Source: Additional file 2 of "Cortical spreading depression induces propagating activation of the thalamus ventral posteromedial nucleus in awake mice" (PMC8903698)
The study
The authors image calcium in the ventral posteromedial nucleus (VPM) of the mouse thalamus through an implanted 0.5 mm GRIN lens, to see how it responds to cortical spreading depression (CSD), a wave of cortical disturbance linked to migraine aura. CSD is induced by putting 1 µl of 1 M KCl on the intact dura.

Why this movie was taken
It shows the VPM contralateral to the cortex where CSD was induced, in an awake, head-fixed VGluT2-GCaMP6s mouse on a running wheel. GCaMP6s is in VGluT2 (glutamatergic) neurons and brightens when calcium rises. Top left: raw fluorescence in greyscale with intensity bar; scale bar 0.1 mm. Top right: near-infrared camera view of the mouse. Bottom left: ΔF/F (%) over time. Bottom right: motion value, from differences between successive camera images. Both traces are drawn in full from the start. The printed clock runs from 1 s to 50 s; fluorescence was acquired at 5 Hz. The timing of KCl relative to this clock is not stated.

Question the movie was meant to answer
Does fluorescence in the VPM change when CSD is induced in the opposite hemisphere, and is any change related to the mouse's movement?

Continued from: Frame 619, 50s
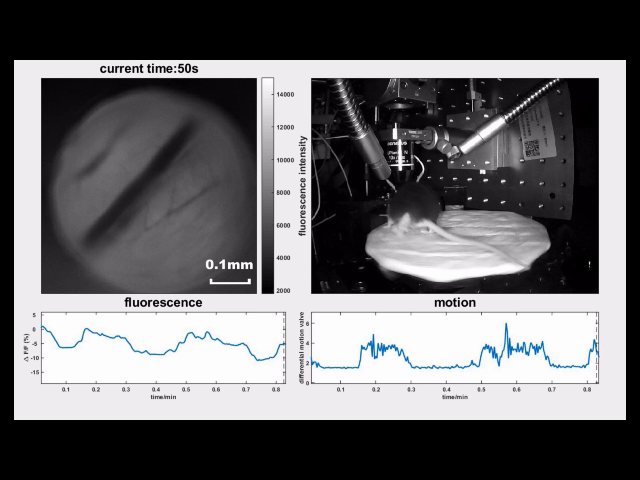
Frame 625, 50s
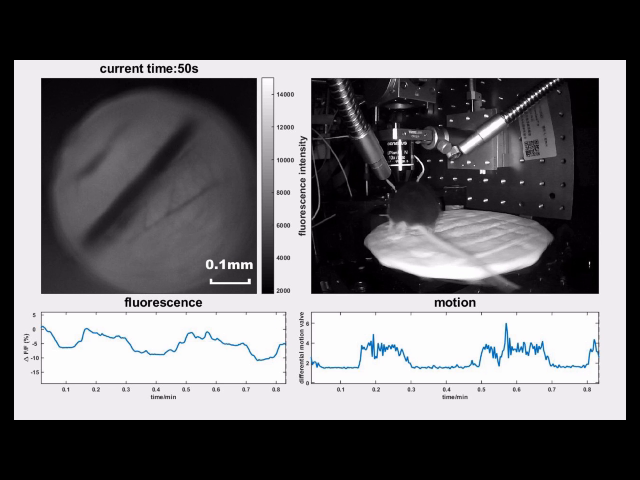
The VPM population's calcium holds near −5% as the mouse keeps stepping through the movie's last fraction of a second. Its hind feet change position under the trunk, its tail blurs and then straightens over the near edge of the wheel, and the wheel surface turns. Motion eases towards 3 without a matching change in the nucleus. The interval is too short for GCaMP6s to decay much, so steady brightness cannot show whether relay neurons are still firing at the same rate or have begun to adapt.

The final rise of about 6 points from rest is similar to that at the first run, well before the probable KCl application. The nucleus therefore probably still responds to movement or arousal much as before, despite its lower baseline. The nucleus ends evenly bright, with no CSD-like front.

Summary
The VPM relays touch and pain from the face to the cortex, and arousal and inhibition from the reticular thalamus set how strongly it responds. Here GCaMP6s reports the pooled calcium of its VGluT2 neurons. That calcium repeatedly follows the mouse's behavioural state. As an early movement ends (1–4 s), ΔF/F falls from about +1% to −4%, reaching −6% at rest. It crests near 0% as running begins (about 10 s), sags during the run (about −2% at 14 s), then drops to nearly −9% after the mouse stops (19–25 s). It climbs from about 25.5 s, first with small tail and postural movements and then with running, to a crest near −1% at 31 s. During that climb a fine-tipped tool, probably the KCl pipette or syringe, is brought to the head (about 28–30 s) and withdrawn by 31 s. Calcium dips during a pause (33–34 s), rebounds by 35 s and sags to between −4 and −5% by 38 s. The next rest brings it to about −11% (44–45 s), and renewed movement returns it to about −5% (49–50 s). Arousal and facial or body feedback probably drive these swings, over a slow downward drift. Blood changes may contribute; tissue shift, only a few micrometres, probably contributes little to the large swings.

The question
The movie answers this partly. Fluorescence in the VPM changes by several percent, and its main swings are related to movement: it rises around movement onset (8–10, 26–31 and 47–49 s) and falls after movement ends (1–4, 19–25 and 41–44 s). The relation is to state rather than movement size, since calcium sags while motion stays high (10–14 and 35–38 s). Swings of the same size occur before the tool arrives and after it leaves, so they do not need CSD. No front, flare or large transient suggests a CSD response, and all parts of the nucleus rise and fall together. By contrast, the paper's movie of the VPM on the CSD side shows a wave approaching 100% ΔF/F that crosses the nucleus over several seconds. Other work also finds that CSD raises firing in the thalamus of the same side (PMC3620066). However, the KCl timing is inferred from the tool, only about 20 s follow it, and no cortical recording confirms CSD, so a small or later effect cannot be excluded.

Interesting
First, calcium begins rising before the mouse runs, by about 1.6 s near 8 s and about 4 s near 25.5 s. Small tail or postural movements accompany these early rises and hardly register in the motion value, so calcium does not clearly lead all movement. I am confident of the lead over running, because the raw images show it too. Arousal or whisking may drive both; synchronised whisker and pupil video, with whisker-pad paralysis, would separate the causes.

Second, calcium crests at onset and sags during continued running (10–14, 31–33 and 35–38 s). Relay neurons may adapt or be inhibited by the reticular thalamus. The pattern is clear but its cause is uncertain. The large vessel's shadow deepens slightly during running, so blood absorption could deepen the sag, and in cortex calcium-independent GFP also changes at running onset (PMC12119086). A calcium-independent reference signal and electrical recording would test this, as would silencing the reticular thalamus.

Third, successive resting lows deepen (about −6, −9 and −11%) at similar motion. The first step precedes the tool, so bleaching is the likeliest cause; falling tonic activity is less certain. Saline controls, varied illumination and long recordings with cortical confirmation of CSD would distinguish them.

